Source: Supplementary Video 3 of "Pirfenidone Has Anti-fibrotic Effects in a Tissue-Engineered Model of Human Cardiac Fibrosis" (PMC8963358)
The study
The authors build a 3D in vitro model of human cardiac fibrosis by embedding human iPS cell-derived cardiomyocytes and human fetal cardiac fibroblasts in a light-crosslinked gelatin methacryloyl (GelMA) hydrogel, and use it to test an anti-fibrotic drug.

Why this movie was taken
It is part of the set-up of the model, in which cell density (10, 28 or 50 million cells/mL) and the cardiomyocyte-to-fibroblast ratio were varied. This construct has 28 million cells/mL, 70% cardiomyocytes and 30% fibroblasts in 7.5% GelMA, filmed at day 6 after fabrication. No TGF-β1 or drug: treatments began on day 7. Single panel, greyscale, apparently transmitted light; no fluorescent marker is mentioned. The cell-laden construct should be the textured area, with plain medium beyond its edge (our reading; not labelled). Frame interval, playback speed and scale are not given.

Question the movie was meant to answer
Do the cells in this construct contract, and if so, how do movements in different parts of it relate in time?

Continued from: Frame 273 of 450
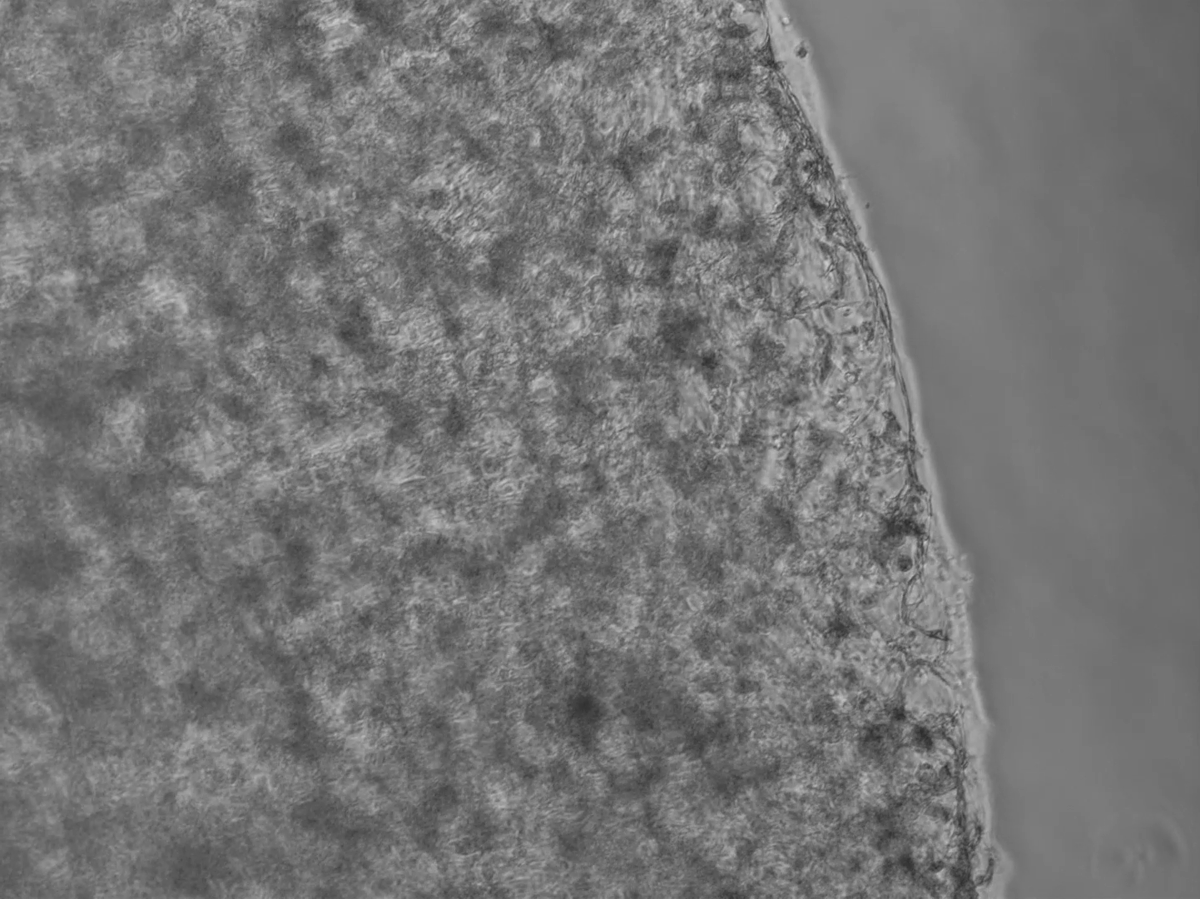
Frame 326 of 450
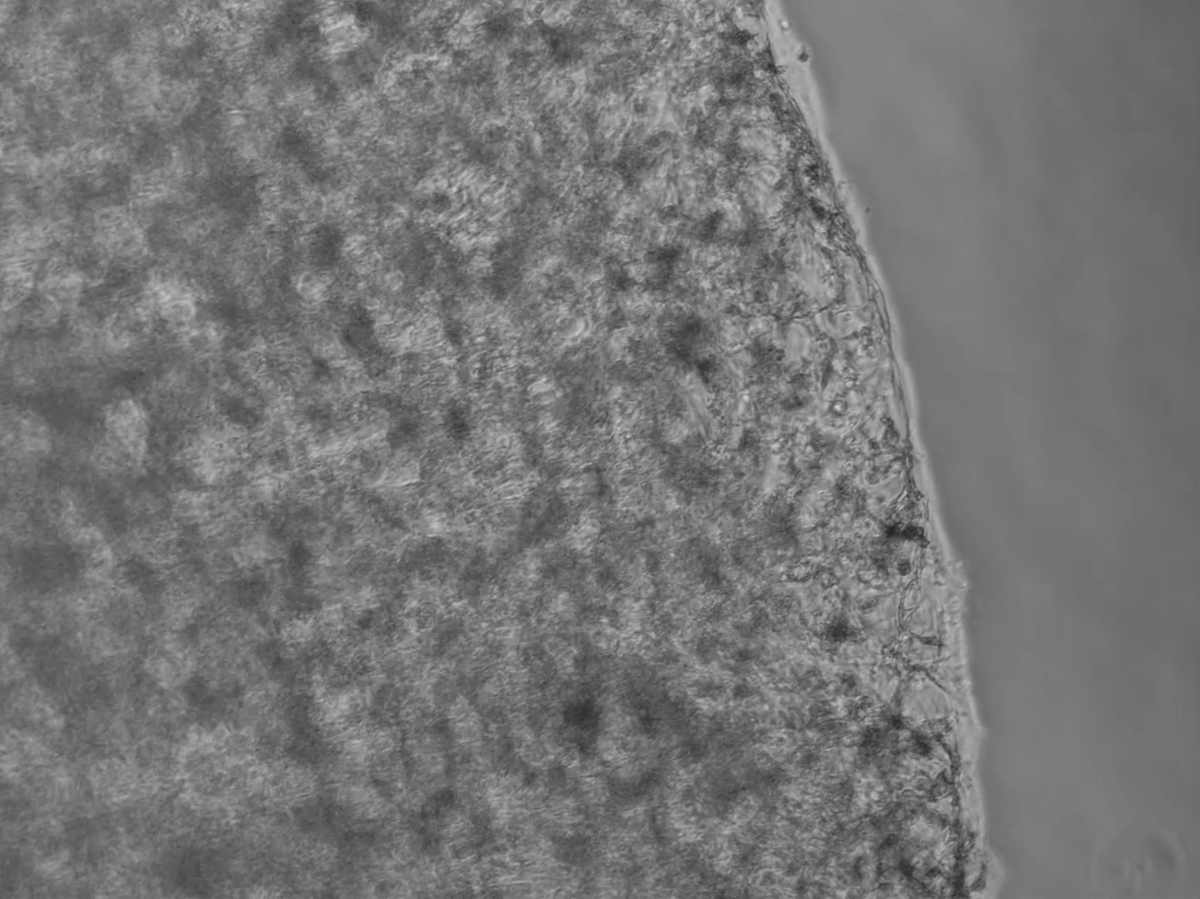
The construct has finished another beat and is nearly back in its relaxed shape, so the difference from the previous view is a matter of beat phase, not remodelling. Two excursions were furthest out near frames 283 and 316. Between them the rounded cells inside the border stay distinct through a rest of about ten frames, lose definition together, and regain it at nearly the same places. The branched cells also return to their positions.

At the outward peak, cells near the lower margin lie about two thirds of a rounded cell's width toward the medium from rest. Cardiomyocytes shortening toward one another would draw a free edge inward, so this edge is probably bulging as nearly incompressible tissue is squeezed, or being pulled from outside the view. A deeper dark cluster moves the same way but less far, so the tissue between it and the edge is stretched, not simply carried.

The full return suggests that the gel and fibroblast network recoil elastically after calcium is cleared. Visible regions still share one rhythm, without proving electrical coupling.

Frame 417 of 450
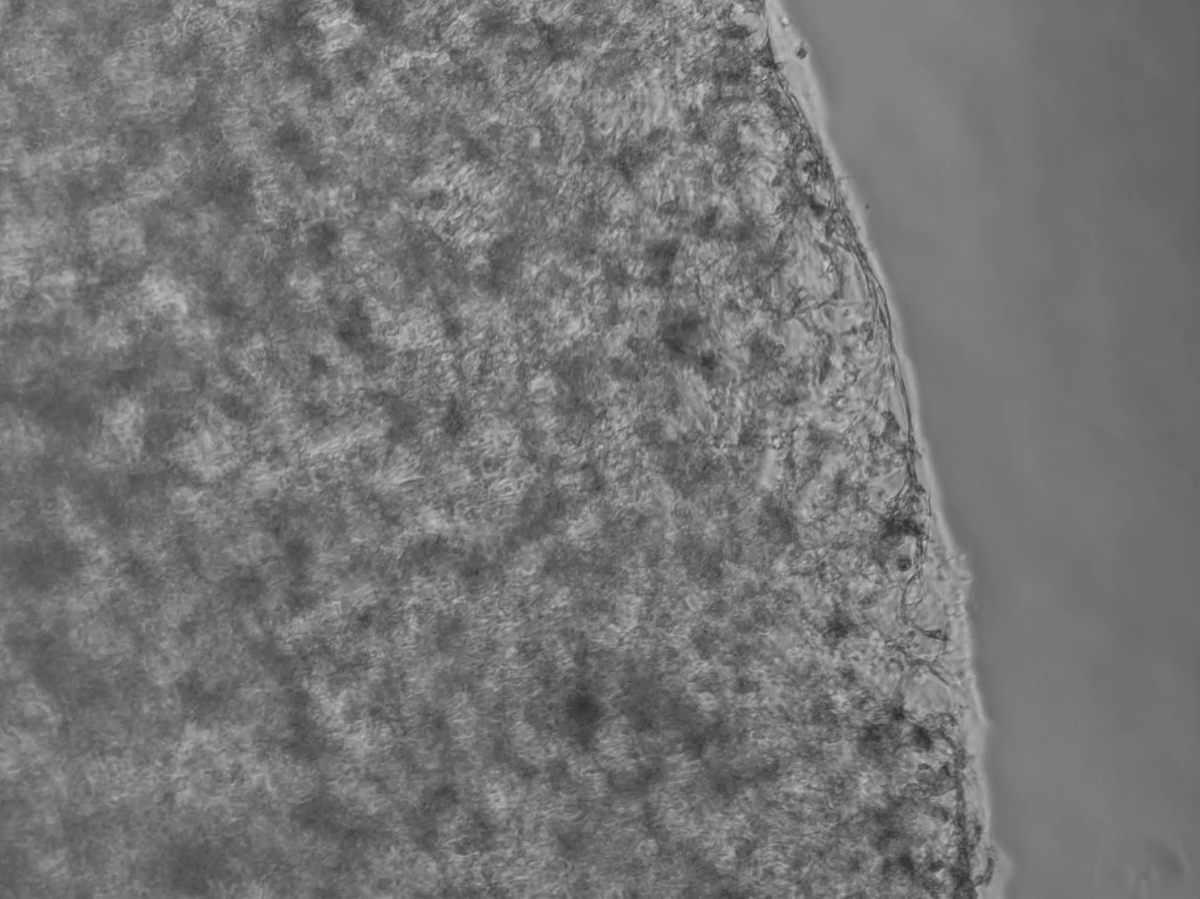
The construct is entering another contraction, so its different look from the previous view reflects beat phase; the branched cells and gel border keep their arrangement without lasting compaction. Two excursions lie in between, furthest out near frames 353 and 390. Over a cycle of roughly 36 frames, cells inside the margin change focus over about ten frames, regain it over ten or slightly more, and rest for about a third. Onset and recovery thus last nearly equally long here, so this time course alone does not separate the calcium-driven rise of force from elastic recoil.

As the stroke begins, the upper interior draws away from the medium while the lower margin moves slightly toward it and along the border. Widening of the tissue and a slight rotation, about a fifth of a degree, both contribute. Moving in opposite directions at the same moment shows real deformation and still fits one shared rhythm, with some regions probably shortening out of view and others being pulled or squeezed. Timing alone cannot establish gap-junction coupling.

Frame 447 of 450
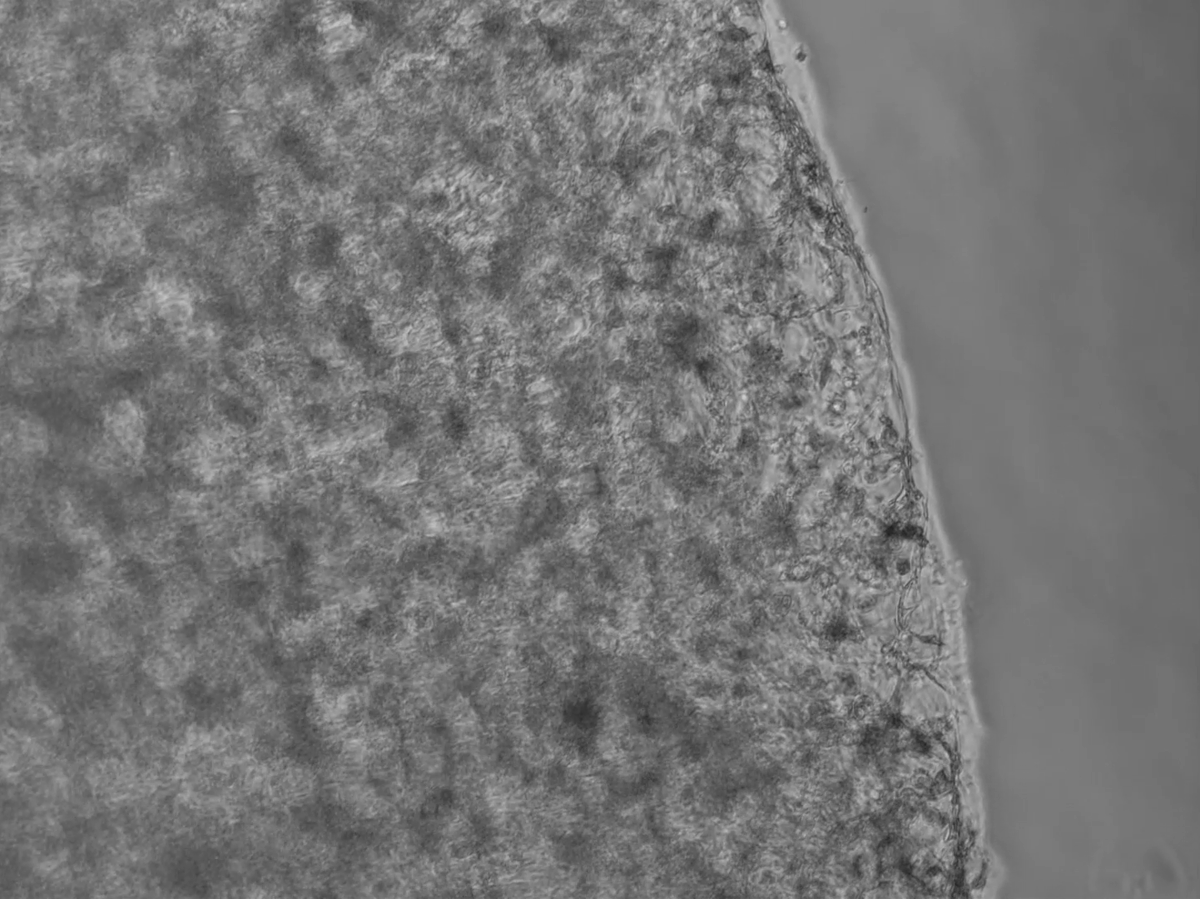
The construct completes one more outward swing, furthest out near frame 427, then relaxes into rest with the same cell arrangement as after earlier beats. Cells inside the margin stay out of their resting focus for about ten frames, the rounded ones become distinct over the next ten, and then they hold nearly still. The lower margin moves outward to about two thirds of a rounded cell's width from rest and draws back by frame 437.

The return fits cardiomyocytes clearing calcium, largely back into the sarcoplasmic reticulum, so that crossbridges release and the strained gel recoils. Drifting material in the medium swings further than the tissue edge, as expected if moving tissue pushes the surrounding fluid; motion of the whole field would shift everything alike.

At this cell mix, the fibroblasts and gel therefore do not prevent repeated beating. The visible regions share one rhythm, but the lower margin starts outward slightly before the upper interior, while that interior is still moving the other way. Whether gap junctions or elastic pull unite them would need calcium or voltage imaging.

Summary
Day-6 engineered heart tissue, containing cardiomyocytes and fibroblasts in GelMA, moved rhythmically and reversibly. It made 12 similar excursions about 36 frames apart (34–39; the picture renews only every three or four frames, and the rate in seconds is unknown). The likeliest driver is spontaneous cardiomyocyte firing: calcium rises, sarcomeres shorten, and the gel and fibroblast network recoil once calcium is cleared. In each cycle the lower margin first slid along the border while the upper interior drew away from the medium. Then everything swung toward the medium, the margin by about two thirds of a rounded cell's width and the far interior by less, and returned. At the outward stroke the visible tissue was stretched by about 0.6%. Each return reached nearly the same rest shape, so no net compaction is visible.

The outward state is probably the contracted one, although a free edge might be expected to retreat. In the paper's calcium movie of another construct, two sides of the fluorescent outline move outward and one inward after each calcium rise. Movement alone does not settle this here.

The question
Largely answered. The construct contracts, and all visible regions share one rhythm. Stage or dish movement is excluded because regions move by different amounts, briefly in opposite directions, and loose material in the medium swings further than the tissue. Companion constructs without fibroblasts (day 7) or with 10 million cells/mL show only isolated spots flickering at different rhythms, with no comparable bulk movement; the 50 million construct moves as a whole, as here. Regions are not exactly in step: the upper margin reaches half its outward movement about three frames after the lower margin, and the upper interior four to five frames after, averaged over the beats. This may reflect conduction or elastic transmission. Gap-junction coupling cannot be inferred: cardiac fibroblasts can couple to cardiomyocytes through connexin 43 in microtissues [PMC7284308], but separate cardiac spheroids can also synchronise when linked only mechanically [PMC8313529].

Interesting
First, elongated cells follow the gel border and branch inward. The construct without fibroblasts shows mainly rounded cells at its margin, which supports, without proving, that these are fibroblasts. They may form a tensioned rim that carries force. Vimentin and troponin staining, then laser cutting of the rim, would test both.

Second, cells pass through focus in every beat, before the edge reaches its furthest point. The tissue may thicken, tilt or lift, so edge displacement alone could misstate contractile strength. I am confident of depth movement, but not of its form. Fast volumetric imaging with calcium recording would show which position is contracted; blebbistatin should abolish the movement if myosin drives it.

Third, the lower margin leads and the upper interior first moves the opposite way. A beat may start beyond the lower margin, or one contracting region may pull the rest through the gel. Confidence in the offset is fair, in its cause low, because it is about one image step. The small spread in beat intervals is within that sampling limit, so it is not evidence of irregular pacemaking. Faster calcium or voltage imaging of this field, with and without a gap-junction blocker, would separate conduction from dragging.

